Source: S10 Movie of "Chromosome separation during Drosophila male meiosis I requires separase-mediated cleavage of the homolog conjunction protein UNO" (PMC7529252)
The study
Drosophila males hold homologous chromosomes together as pairs (bivalents) in meiosis I without crossing over. The authors study UNO, a protein found together with known homolog conjunction proteins, and ask how the linkage is undone.

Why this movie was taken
To test a UNO version with two amino acid changes in a match to the cleavage consensus of the protease separase. One live spermatocyte, from the metaphase to anaphase period of meiosis I, expresses this mutant UNO fused to EGFP (UNOnc-EGFP, green) as well as normal UNO. His2Av-mRFP (magenta) marks chromatin. Maximum projections of 30 planes, 45 s apart; clock 0:00:00 to 0:26:15 (h:min:s), scale bar 2 µm. The same sequence plays three times: green set to avoid saturating the bright dot, which the caption places on the XY pair; green raised to show weak dots on autosomal bivalents; then the raised green channel alone in grey.

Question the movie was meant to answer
What happens to the chromosomes and to the bright and weak UNOnc-EGFP signals over this period, and when?

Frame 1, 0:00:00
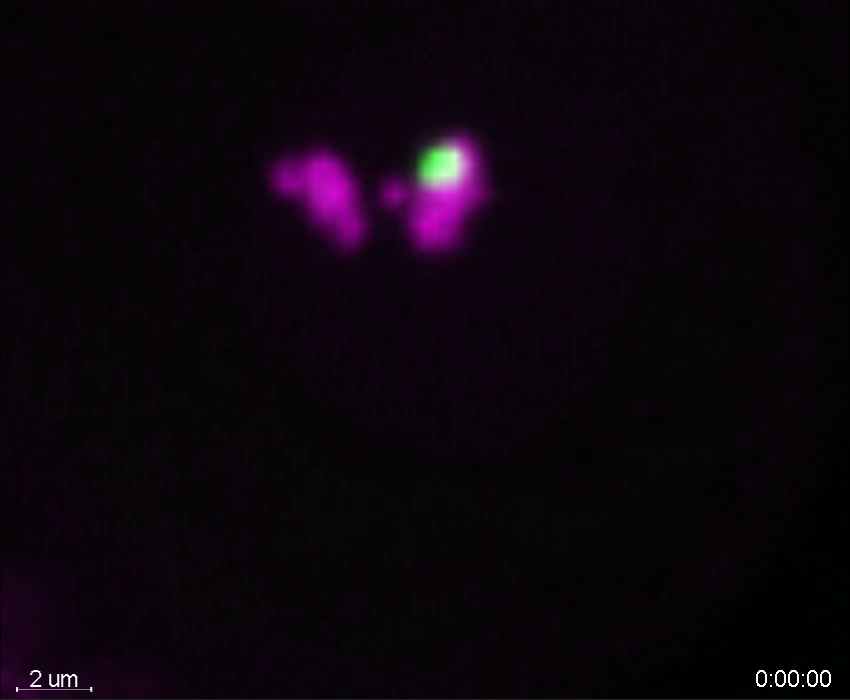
This spermatocyte in meiosis I carries four bivalents: XY, the two large autosome pairs and the tiny fourth chromosomes. Without crossovers, Drosophila males hold homologs together with conjunction proteins, known from other work to include MNM and SNM, which concentrate where X and Y pair, at the rDNA; autosomes carry much less. Spindle microtubules pull homologous centromeres toward opposite poles, and the linkage must resist until anaphase I. Then APC/C activation frees separase, which cleaves cohesin on chromosome arms. Whether separase must also cut UNO is the question here: UNOnc-EGFP has an altered putative cleavage site, so a failure to let go would implicate that site, even though normal UNO is also present.

At this moment the homologs appear still conjoined, before anaphase. His2Av-mRFP shows compact, condensed chromatin in two large masses with a small body between them, probably the fourth-chromosome bivalent, and no two sets have moved apart to poles. UNOnc-EGFP forms one intense focus at the edge of one mass, which identifies the XY bivalent there; that mass probably includes an autosomal bivalent overlapping in projection. Autosomal UNOnc-EGFP is not visible at this display setting, so its absence says nothing yet. A single frame cannot distinguish late prometaphase from metaphase.

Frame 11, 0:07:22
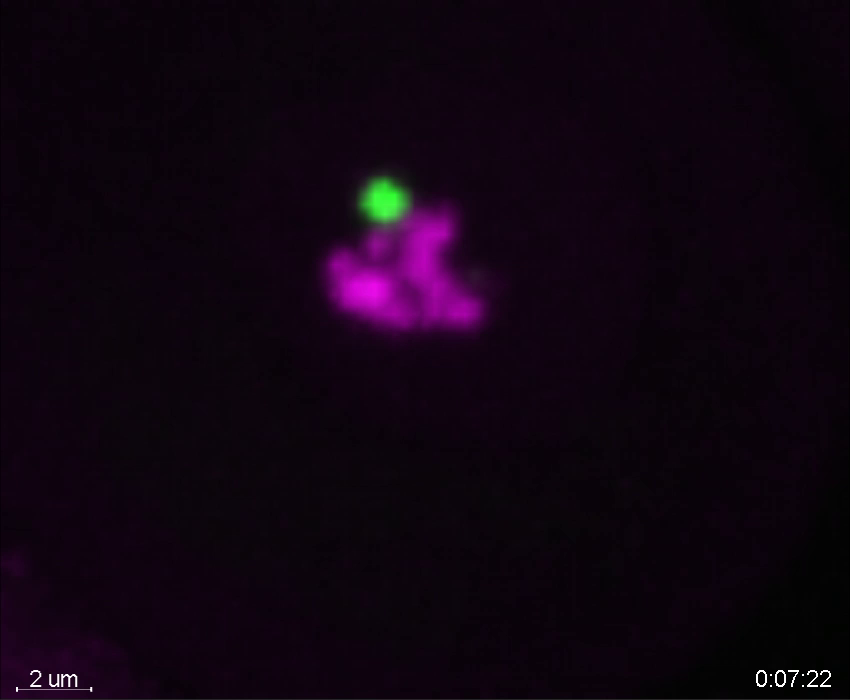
The bivalents are gathering into one group, probably congressing to the spindle equator as homologous centromeres are pulled toward opposite poles and conjunction resists. The two large His2Av-mRFP masses close most of their gap over roughly the first five minutes, then shift more slowly; the small presumed fourth-chromosome bivalent joins them. This favours late prometaphase moving into metaphase, although the spindle is unlabelled and rotation in the projection could contribute. The masses also change outline, with knobs protruding, as expected if microtubules reorient and stretch them.

UNOnc-EGFP remains a single compact focus with no obvious loss or splitting, so the XY linkage material is still in place. It now lies beside the brightest chromatin rather than over it. That may be a change of viewing angle, or the conjunction region may hold little dense chromatin; it is not evidence of detachment. No homologs have separated, so this interval does not yet test whether the mutant site resists separase.

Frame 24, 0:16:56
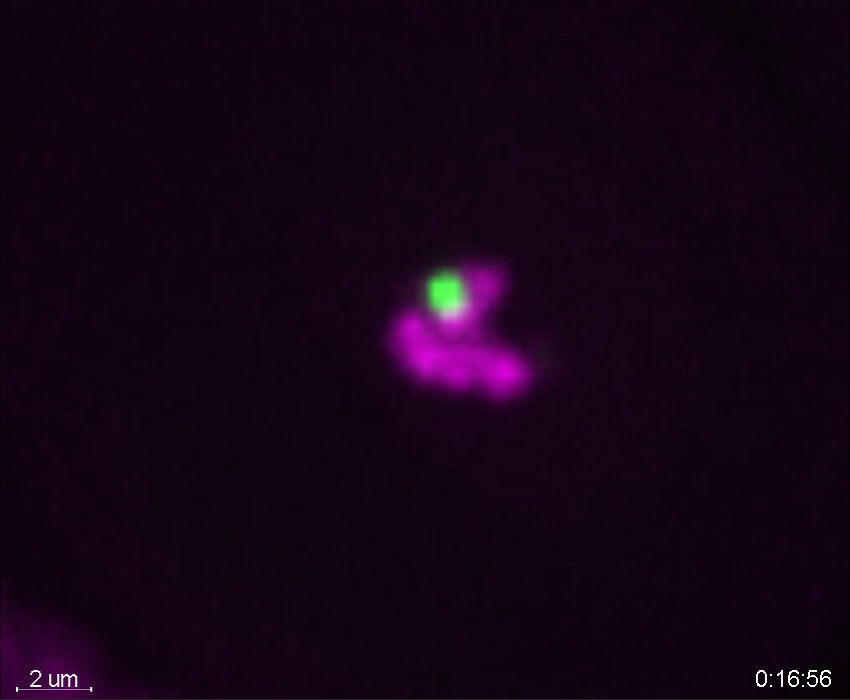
The bivalents hold together in what looks like metaphase I: the His2Av-mRFP chromatin stays in one group and no homolog sets move toward poles. Within the group they still shift. From about clock 0:11:47 to 0:14:43 several lobes, probably individual bivalents or their stretched halves, stand apart, then merge again by 0:15:28 into a curved band with a knob at one end. This reversible opening fits bivalents jostling under spindle tension, or turning in the projection, rather than the start of anaphase.

UNOnc-EGFP keeps its single, compact XY focus, with no clear dimming or split. By about 0:10:18 the focus has settled in a notch between the knob and the rest of the chromatin, and it stays close to there, which is compatible with conjunction material joining X and Y. The one exception, at about 0:16:12, is not XY detachment: the focus stands nearly 1 µm clear of all the chromatin for a single time point and is back in its notch by 0:16:56, so the cell probably moved between the two colour exposures. Because homologs have not separated, persistence here is expected whether or not the altered site blocks separase; the test still lies ahead.

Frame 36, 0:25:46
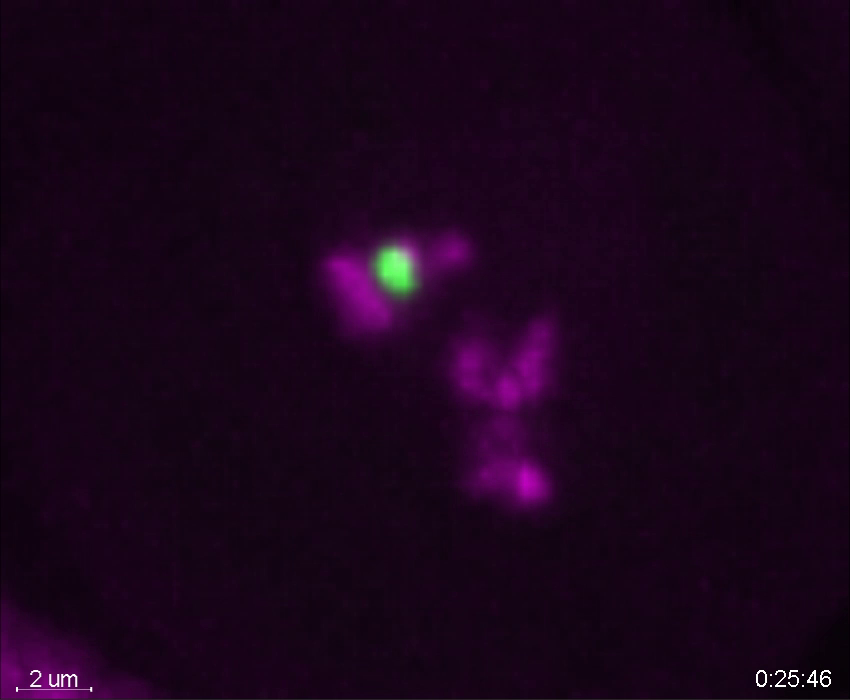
The spermatocyte has entered anaphase I, but the XY linkage does not let go. The chromosomes stay grouped until 0:21:21, when the cluster loosens. By 0:22:49 it has broken into separate His2Av-mRFP masses that continue to spread, reaching roughly 6 to 7 µm by 0:25:46. They lie as several unequal clumps strung along a curve rather than as two clean polar sets, so I cannot say which autosomal homologs have parted. The V near the middle at the end is largely two neighbouring clumps that swing together, so it is weak evidence for sister arms opening. Conjunction in fly males does not depend on sister cohesion (PMC7529219), so the spreading itself means that some homolog links have been cut or have given way.

UNOnc-EGFP stays one compact, bright focus throughout, with no fall in its summed signal and with chromatin on both sides, probably X and Y still tethered and under opposing pull. Persistence now is informative, unlike before. In the study's film of normal UNO-EGFP, also made with normal untagged UNO present, the focus is bright while the chromosomes are grouped and gone 45 s later, as they part. The contrast supports the altered site being needed for UNO removal. The raised-signal replay is still needed to judge the autosomes.

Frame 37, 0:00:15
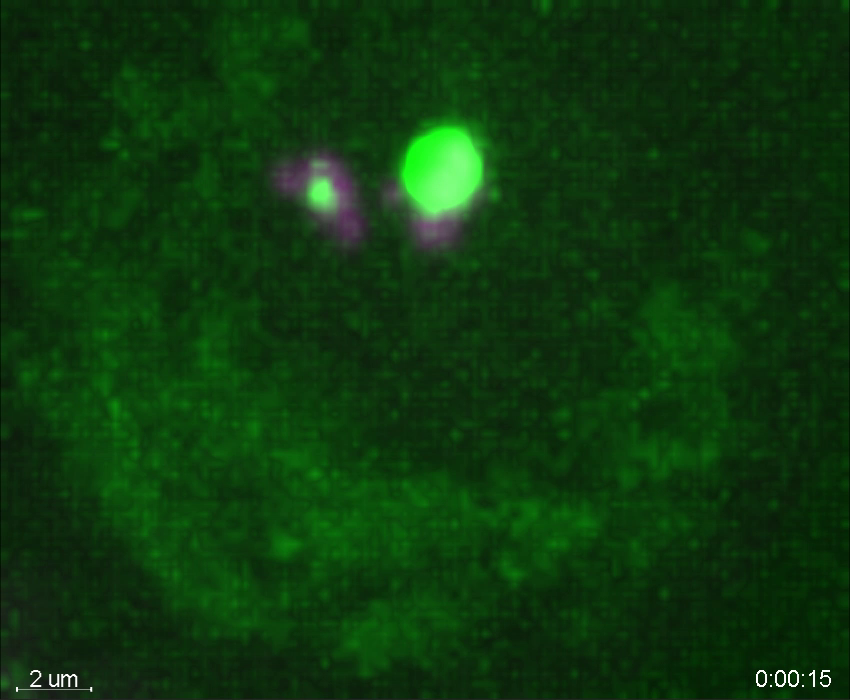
The movie has returned to the start of the same sequence, so the chromosomes have not come back together: this is again the spermatocyte before anaphase, with homologs still conjoined. The raised UNOnc-EGFP display now shows what the first pass could not. The large His2Av-mRFP mass away from XY, presumably a major autosomal bivalent, carries a compact UNOnc-EGFP dot inside its chromatin, with a fainter patch beside it. UNO is therefore on autosomes too, but in far smaller amounts than at XY, whose focus looks swollen only because it is saturated. A few local contacts probably suffice to hold an autosomal pair, whereas XY concentrates conjunction material, likely at the rDNA. A speck beside the XY focus could mark the second large autosome, but it is close to background.

Weak diffuse signal surrounds a darker area near the chromosomes. It may be unbound UNOnc-EGFP or autofluorescence, with the darker area probably being the spindle region. The autosomal dot now provides something to follow into anaphase.

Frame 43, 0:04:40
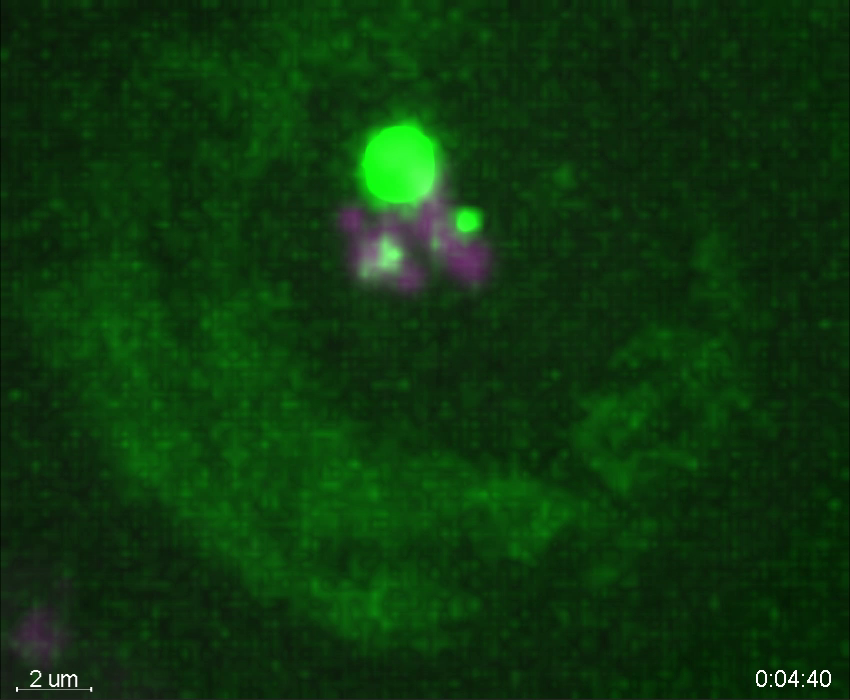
The autosomal linkage holds while the bivalents congress. The large autosomal bivalent closes on the XY bivalent, mostly by clock 0:02:27, and its weak UNOnc-EGFP travels with it, staying inside the His2Av-mRFP chromatin. The single dot now looks like a few uneven patches among chromatin lobes. Several conjunction sites brought into view as the bivalent turns or stretches would explain this better than loss of UNO, since the signal persists and no homologs part. Faint UNOnc-EGFP also appears in the chromatin mass beside XY, probably the second large autosome.

A small, bright UNOnc-EGFP body emerges next to the XY focus at 0:03:55 and lies clear of it by 0:04:40, at the chromatin edge. It may have been hidden earlier by the saturated signal. A bump on the focus at 0:01:43 is on the opposite side from where the body emerges, so it is either the same body before it passed over or under the focus, or a separate lobe of XY material. The body could be a satellite of XY conjunction material, an autosomal site or an unattached aggregate. With the main focus intact before anaphase, it is not evidence of XY separation, but my earlier "single focus" holds only for the lower display setting.

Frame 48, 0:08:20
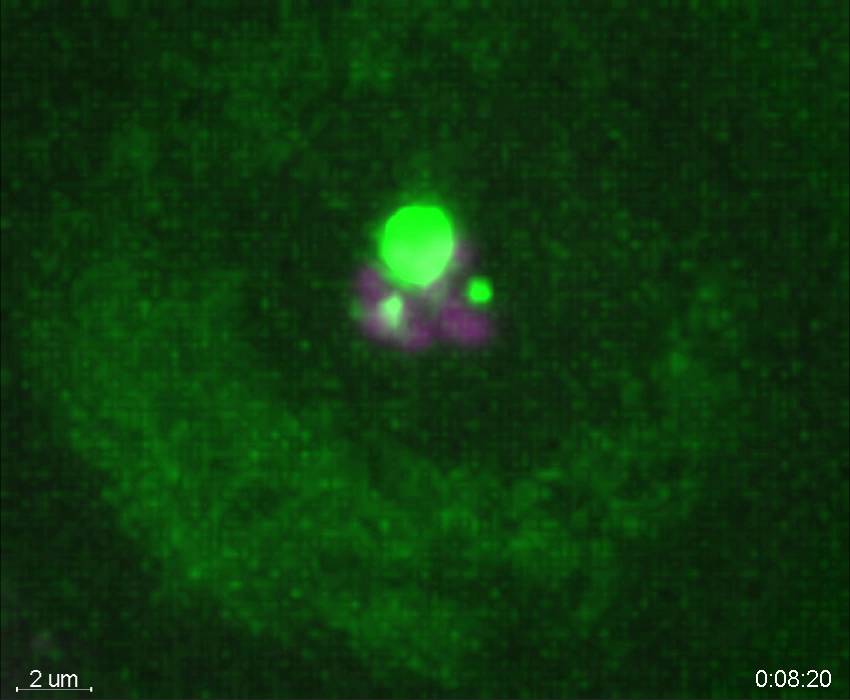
The bivalents are now travelling as one unit into the middle of the darker, presumed spindle region. The XY focus moves about 2 µm, most of it after clock 0:06:08, and the autosomal chromatin comes along. The surrounding diffuse signal also drifts the same way by about 0.5 to 0.8 µm, so part of this is the whole cell moving, but well over 1 µm is movement within the cell. This looks like congression, with kinetochore pulling probably balancing between the two poles. The earlier chromatin gap narrows as the lobes pack together.

UNOnc-EGFP persists at every site. The autosomal signal fades and spreads around 0:05:24, then reads as a clear dot beside weaker patches, which fits chromatin turning and stretching better than turnover of UNO.

The small, bright body swings away from XY with the neighbouring chromatin arm, then returns and follows the group inward. That weakens the free-aggregate idea and suggests attachment to a chromosome, though spindle flow could carry it too. No homologs separate, so the cleavage-site test has not begun in this replay.

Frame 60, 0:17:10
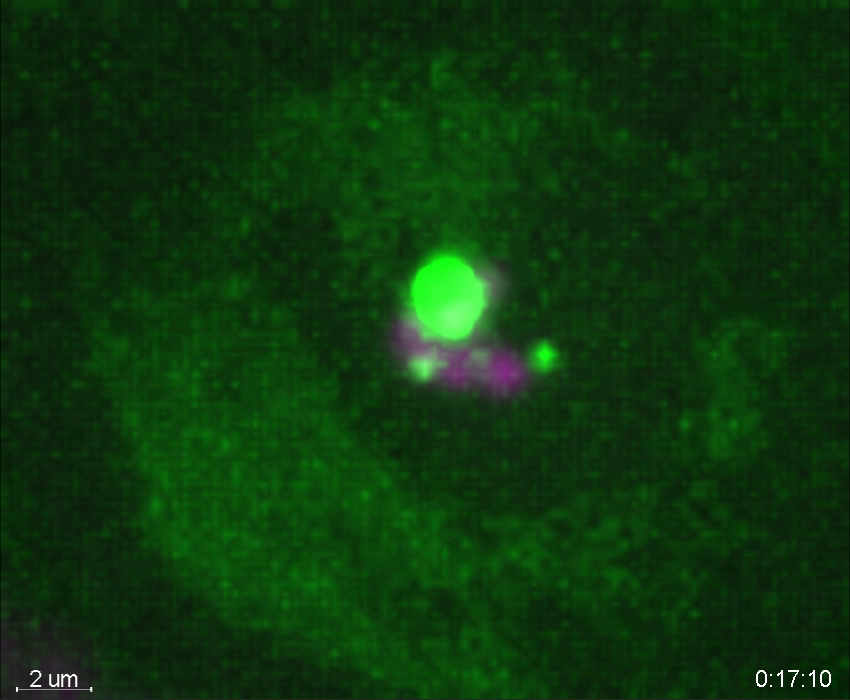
The bivalents are at metaphase I, and their linkages hold while the group stretches and recoils. From clock 0:11:17 to 0:14:14 the autosomal chromatin draws out from the XY bivalent into lobes, and by 0:15:42 it has gathered into a compact arc again. The small, bright UNOnc-EGFP body follows this movement, going from about 2 µm from the XY focus to just over 4 µm and then back to about 3 µm. A reversible excursion fits bivalents under fluctuating spindle tension, or tilting in the projection, rather than an early anaphase.

The autosomal UNOnc-EGFP dot persists and, when the group is extended, sits at a junction between chromatin lobes, where a site joining homologs could lie. A weaker spot shows intermittently between the neighbouring lobes, perhaps on the second large autosome. The small body keeps to the end of the chromatin, which further supports attachment, though its identity is open. At 0:16:26 the XY focus, autosomal dot and small body are all displaced from the chromatin in the same direction, then all return by 0:17:10; a shift of the whole cell between exposures explains this, not loss of attachment. The XY focus has His2Av-mRFP chromatin on opposite sides, possibly X and Y. UNO loss is not expected yet, so the autosomal test still awaits anaphase.

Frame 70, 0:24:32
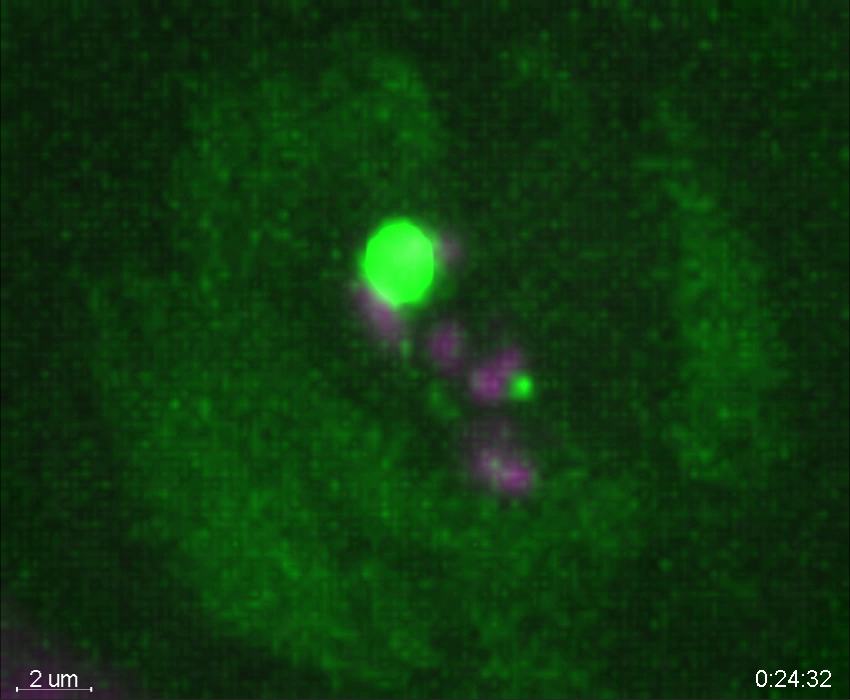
The spermatocyte enters anaphase I, and the autosomal chromatin comes apart while the XY linkage holds. The bivalents stay clustered to clock 0:20:51; by 0:22:20 the His2Av-mRFP group has broken into masses, and the farthest then moves from about 4 to 6 µm from the XY focus in roughly two minutes. This abrupt, sustained spreading differs from the earlier recoil and fits the anaphase trigger. Because homolog conjunction in fly males does not depend on cohesin (PMC4847790), loss of arm cohesion alone would not free them; the autosomal links must have been cut or have given way.

The autosomal UNOnc-EGFP dots do not vanish at onset. One slips to the chromatin edge, and by 0:23:04 a faint, drawn-out signal lies in the gap between masses. This could be uncut conjunction material stretched between homologs pulled apart by force. By 0:24:32 only traces remain there, and the farthest mass is barely above its surroundings, so spreading, partial removal or bleaching are also possible, and I cannot assign homologs. The bright small body persists at the edge of the clump next to the farthest mass. The XY focus still has chromatin on opposite sides, again supporting resistance of the altered site to separase.

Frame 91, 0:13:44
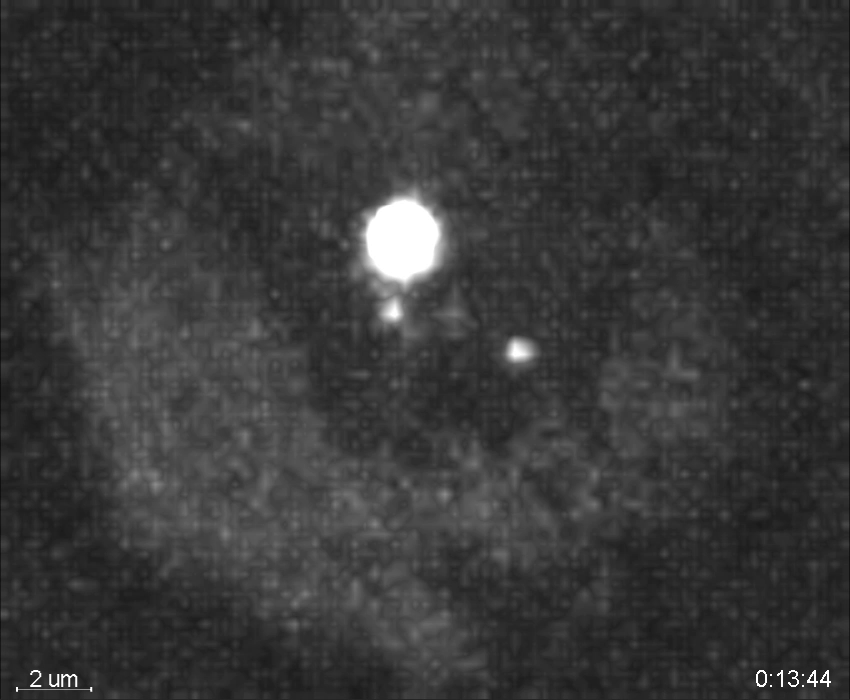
Anaphase is still advancing at the end of the second pass. The small, bright UNOnc-EGFP body, compact at 0:25:16 beside a clump of autosomal chromatin, is by 0:26:00 a faint, broken streak running from that clump into the gap before the farthest mass, as if drawn out between separating chromosomes. The XY focus remains single.

The third replay then begins, so the conjunction sites have not re-formed: by 0:13:44 the spermatocyte is back in metaphase I, before its homologs separate. UNOnc-EGFP alone shows a hierarchy of sites. The XY focus dominates, and a compact dot about 2 µm from it matches the autosomal dot seen earlier at a junction between chromatin lobes. A fainter patch beside it probably marks the weaker site between neighbouring lobes. Both therefore carry EGFP signal of their own at a stage when the autosomal linkage should be intact, making this the baseline for judging the traces left in anaphase.

The small, bright body lies just over 4 µm from XY, at the stretched phase of the excursion already described; with chromatin hidden, its attachment cannot be tested here.

Diffuse signal curves around the darker zone holding these sites. In fly spermatocytes, membranes derived from the nuclear envelope are known to surround the spindle (PMC5004606), which could produce this zone.

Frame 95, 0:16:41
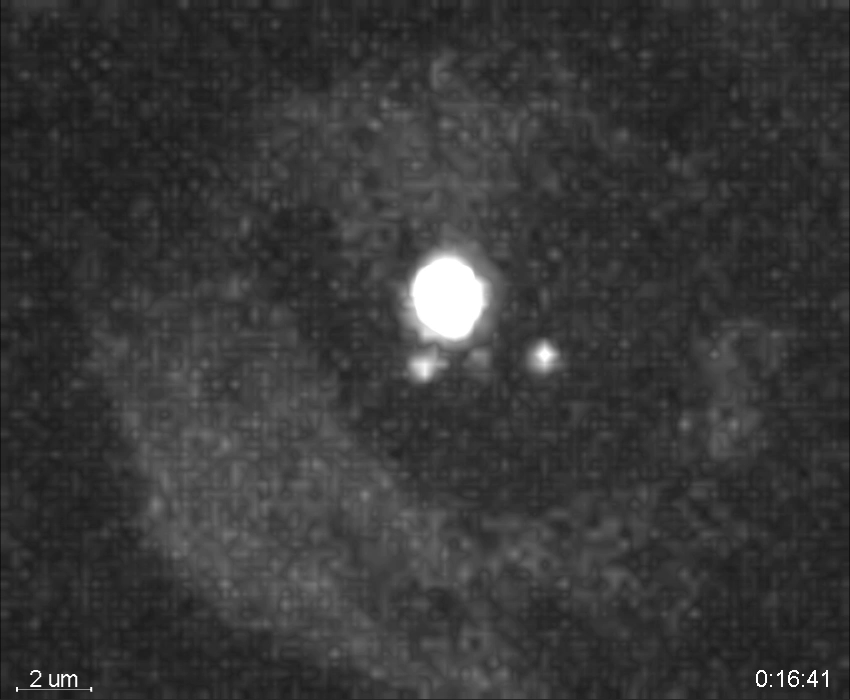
The conjunction sites recoil together in metaphase I without losing UNOnc-EGFP. The small, bright body goes from just over 4 µm from the XY focus to just under 3 µm by clock 0:15:12, then holds near that distance, matching the time when the chromatin lobes regathered in the previous pass. The autosomal dot instead stays about 2 µm from XY throughout. The body's arm therefore probably does most of the shortening, as expected if spindle pull on it relaxes, though tilting in the projection could contribute. The shift of all the sites at 0:16:41 is mostly movement of the whole cell, since the surrounding diffuse signal jumps about as far.

The autosomal dot briefly shows a fainter side lobe at 0:15:57. It could be several conjunction sites or a stretched one, but this is the time point when the cell lurched and chromatin and UNOnc-EGFP were out of register in the earlier passes, so motion may have smeared it. The weaker neighbouring spot smears, is hard to see and then reappears at 0:16:41, so its flicker is not removal of UNO. This persistence is expected before anaphase.

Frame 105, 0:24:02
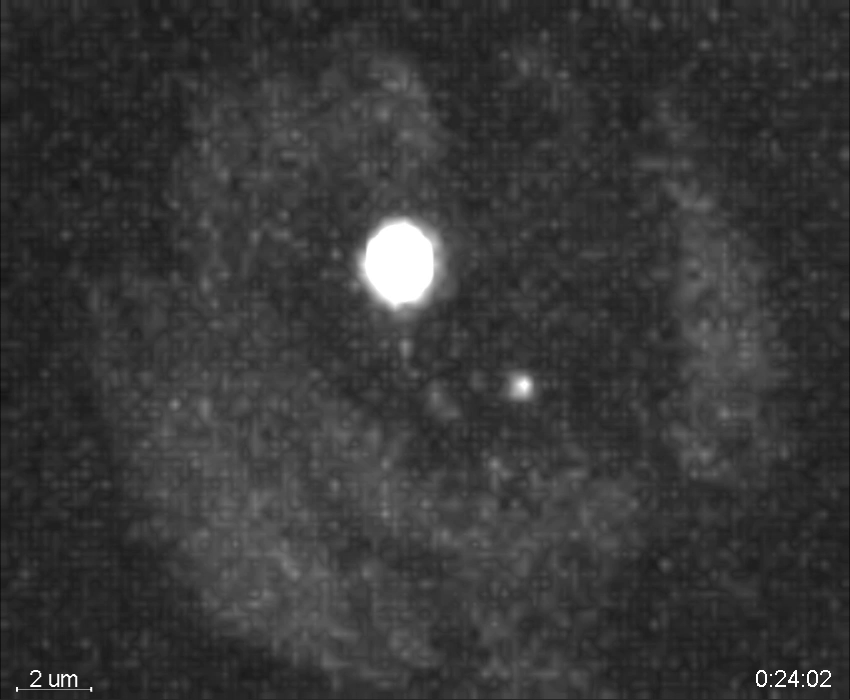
The autosomal conjunction material is stretched and thinned as anaphase I begins, while the XY linkage stays intact. Until clock 0:20:22 the autosomal UNOnc-EGFP dot holds its place about 2 µm from XY. By 0:21:50 it has dimmed and trails a tail, and by 0:24:02 only a faint patch almost 4 µm from XY and a speck nearer to XY remain. The weaker neighbouring spot can no longer be told apart from 0:21:50.

This coincides with the chromatin breaking apart in the earlier pass, so homologs pulled poleward probably draw out material that resists cutting. Partial dispersal is also possible, perhaps helped by cleavage of the normal UNO in the same complexes. The small, bright body stays distinct as it moves from about 3 to 4.6 µm from XY, which makes bleaching, suggested earlier, an unlikely main cause.

The XY focus neither splits nor visibly shrinks, though saturation would hide modest loss here. Resistance to removal thus looks clearest at XY, where UNO is most abundant.

